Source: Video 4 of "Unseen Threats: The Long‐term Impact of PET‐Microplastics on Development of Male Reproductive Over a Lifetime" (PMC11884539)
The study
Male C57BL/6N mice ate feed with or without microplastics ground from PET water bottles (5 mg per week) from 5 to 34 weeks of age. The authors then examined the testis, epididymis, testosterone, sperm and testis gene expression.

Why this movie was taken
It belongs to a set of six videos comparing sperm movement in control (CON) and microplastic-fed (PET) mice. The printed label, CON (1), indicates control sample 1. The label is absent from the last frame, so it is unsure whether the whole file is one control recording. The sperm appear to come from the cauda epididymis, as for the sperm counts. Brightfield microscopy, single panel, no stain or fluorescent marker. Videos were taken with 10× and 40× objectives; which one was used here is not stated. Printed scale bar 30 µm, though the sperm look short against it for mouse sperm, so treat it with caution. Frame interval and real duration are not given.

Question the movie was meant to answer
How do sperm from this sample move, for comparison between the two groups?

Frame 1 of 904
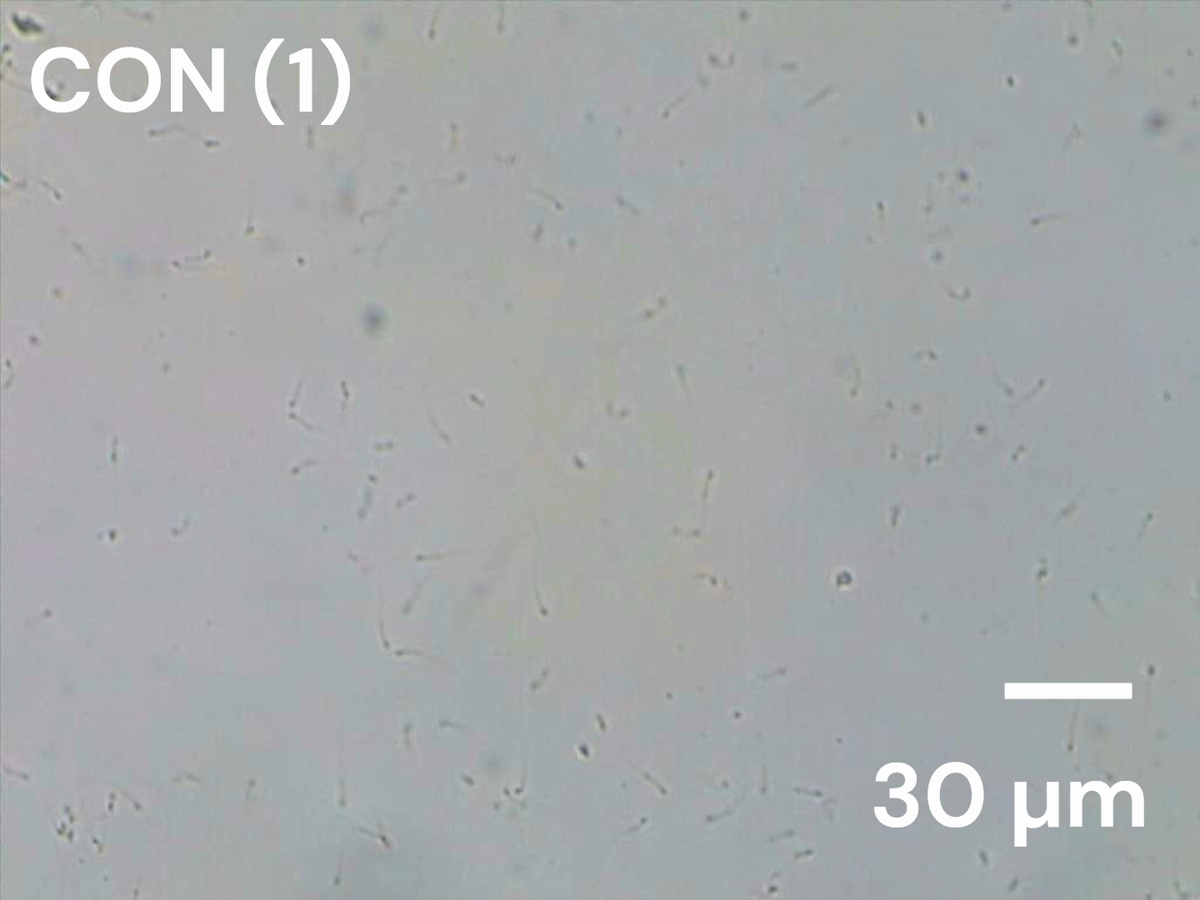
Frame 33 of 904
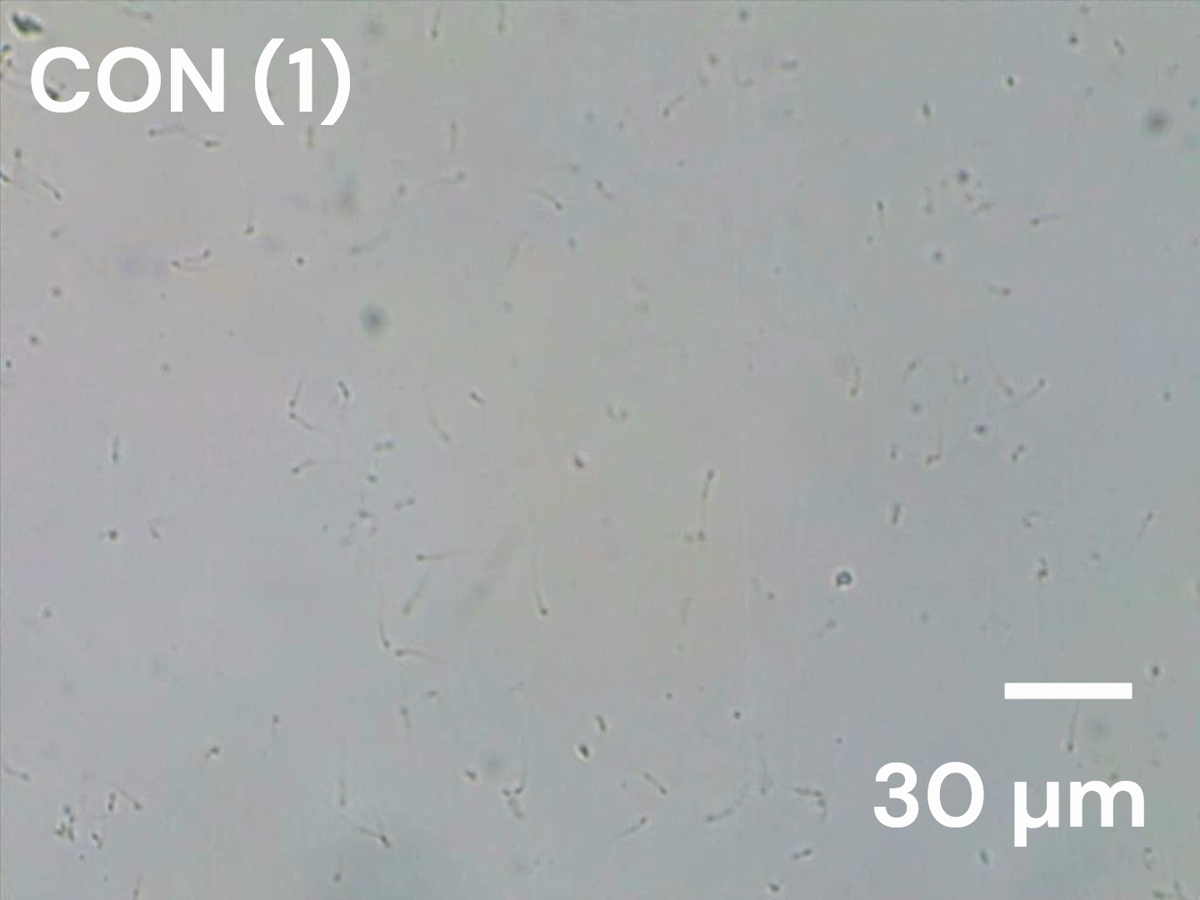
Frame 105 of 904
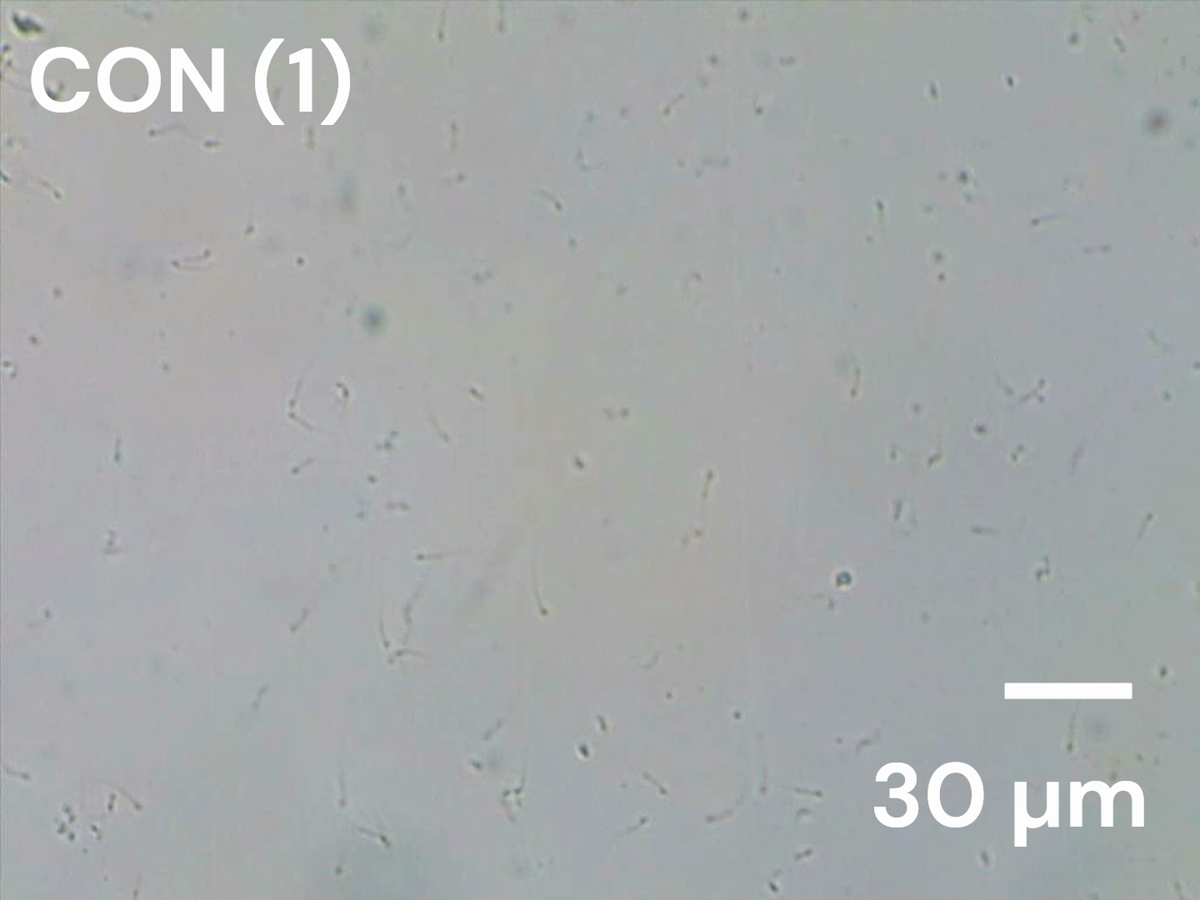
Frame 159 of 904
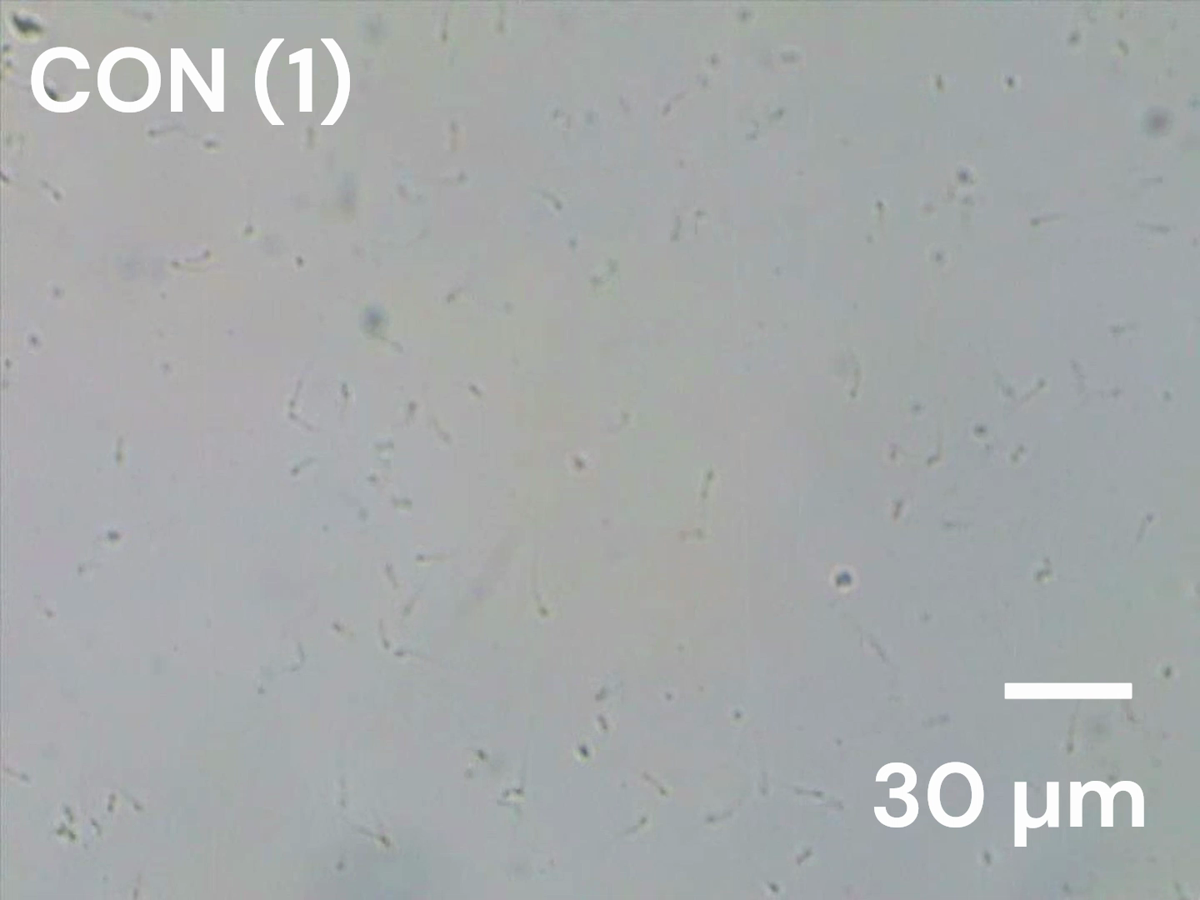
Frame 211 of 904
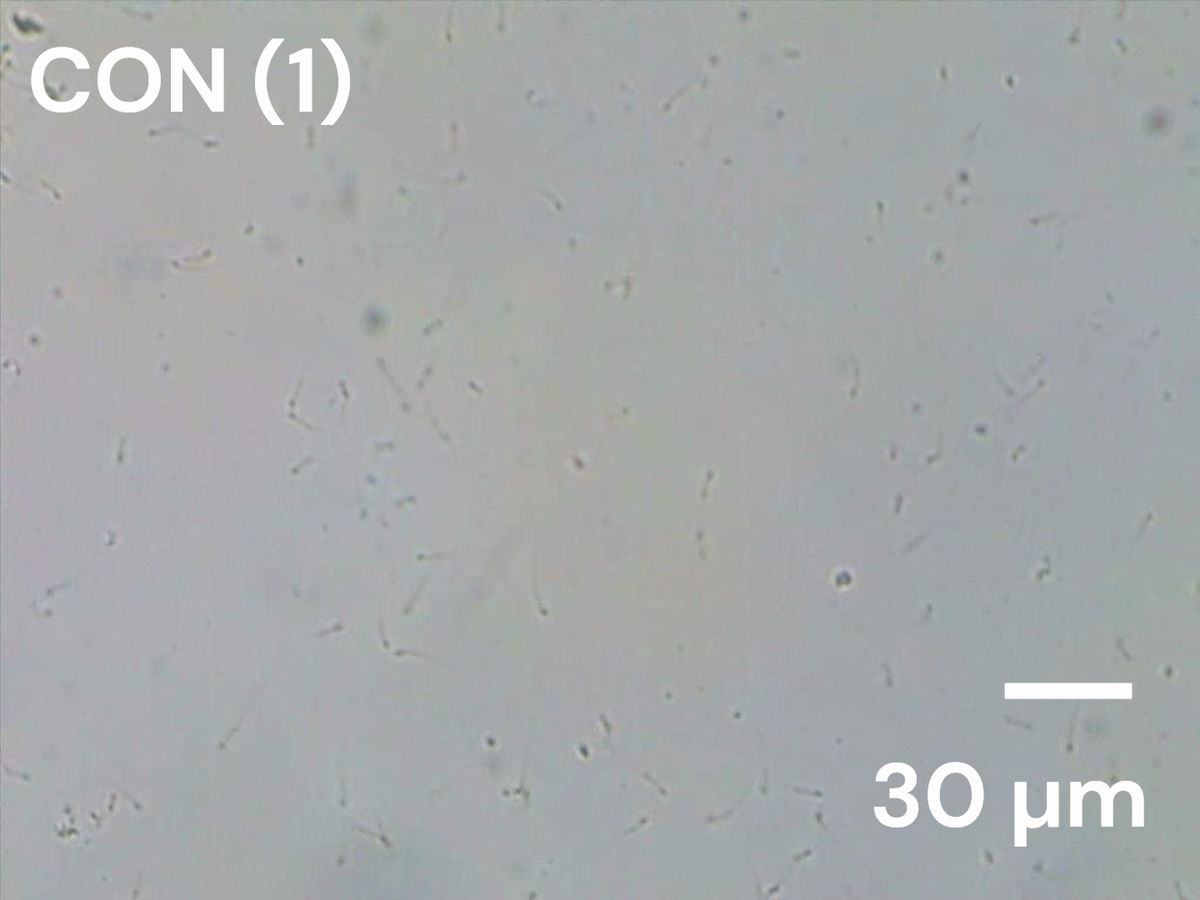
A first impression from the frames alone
The three control videos apparently show one field. The earlier file comparison recorded in the summary found that CON (2) and CON (3) contain this same footage, including the stray last frame. The images here cannot re-verify that. If confirmed, the dozens of immobile and about twenty moving sperm represent one control field, so the striking control-PET contrast cannot show between-animal variation.

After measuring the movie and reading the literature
Three control sperm videos are one recording
All three videos labelled as control samples show the same swimming sperm at the same moments, so the published sperm-movement comparison sets one control recording against three different microplastic-group recordings.

The paper says sperm from microplastic-fed mice move less and points to six videos, three labelled control and three PET. Are the three control videos three samples?

The publisher's copies and original recordings could not be reached, so this concerns the files as served, every second frame.

In 3 of 3 control files the same sperm do the same things at the same frames. Swimming cells make this decisive: dirt or lamp pattern could recur between recordings, but many independent swim paths could not. Maps of motion correlate at 0.999 among control files and 0.03 with PET (1). Away from the labels, all 452 frames in all three pairs differ by less than 1 grey level, with medians of 0.02 to 0.17. Different recordings differ by about 2 and correlate below 0.06 at any shift or flip.

Some measurements are less tidy. Control files resemble each other more than neighbouring frames of one file do at 399 to 414 of 451 frames, not all; each file holds over 60 near-repeated neighbours, which makes that comparison harsh. CON (2) slips by one step at 3 of 444 frames. No full frames hash alike. Separate re-rendering of one clip would give all three.

That the files carry different labels also argues against a download fault. An assembly error before or at deposit is the plain explanation; this is inferred, and intent cannot be judged from pixels. In all three files the last decoded frame shows another field without a label, matching none of 45 sampled PET frames. It may be the start of another control clip, but its group is unknown.

The consequence is narrow. The control side has one recording, so it shows no variation between control fields or mice. The three PET clips are distinct fields, though that does not prove three animals. The passages read, Figure 4 and the supplement text give no motility percentage, speed or test, so the movement claim appears to lean on these clips. Sperm counts and tissue measurements are separate data, and another study reports fewer and less viable sperm after PET particles. I offer no motility comparison, because drift, debris, density and focus differ between clips.

Identical material under different labels is a known publication problem, most often thought honest error. I found no correction. The next step is to ask for the original control recordings with animal identities. This is a check of evidence, not a biological discovery.

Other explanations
1. Duplication on download or at the journal's server. Against: three different labels and no equal full-frame hash, so three separately rendered files. About 0.01.
2. Three samples at similar-looking fields. Against: freely moving sperm coincide over 452 frames. Below 0.001.
3. One field filmed at three times. Against: zero offset and matching swim tracks. Below 0.001.
4. Shared dirt, lamp pattern or compression grid. Against: the PET files fail the same test. Below 0.001.
5. CON (1)-(3) meant as three presentations of one sample. The paper does not say so; PET (1)-(3) are three distinct fields; Table S4 uses CON1-4 and PET1-4 for separate RNA samples, though that numbering need not be the same. About 0.03.
6. The wrong clip was exported while other control clips exist: a subtype of the best explanation. Frame 903 shows another sperm-dense field in all three files. Against over-reading: the tail is the same field in PET1 and PET2 and black in PET3, and frame 903 carries no group label. About 0.6 that it comes from another control clip.

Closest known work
Nearest: PMC4941872 (opened by passages), a survey of image duplication. Its Category I, simple duplication, is identical panels in one paper standing for different conditions, judged most likely to be honest error; 230 of 782 problematic papers. Same: identical material under different labels. Differs, and left as new: this particular instance, in whole videos labelled as replicates of one group.
PMC11598153 (opened by passages): PET particles lowered sperm number and survival and raised malformation in male mice. Supports harm to sperm; the retrieved passages do not report movement, and it has no bearing on these files.
PMC12505991 (not opened, abstract): duplication screening at journals.
PMC12766997 (not opened, abstract): liver study with the same dose and ages.

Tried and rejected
Exact hashing found no match; insensitive, because labels and re-encoding change each frame. First comparison script returned nothing and was replaced. The claim that cross-file differences are always smaller than neighbouring-frame differences was tested and failed at 37-52 of 451 frames, so it is narrowed to most frames. PET-PET copies, with shifts and flips: none. Stray frame from a PET clip: no match in 45 PET frames. A CON-PET motility comparison was dropped: drift in PET1 (up to 7.3 px) and PET2 (4.9 px) inflated motion, correction cut their transient counts from 54 to 20 and 40.5 to 16, and debris, density and focus differ (sharpness 1.85 CON, 1.5-3.0 PET).

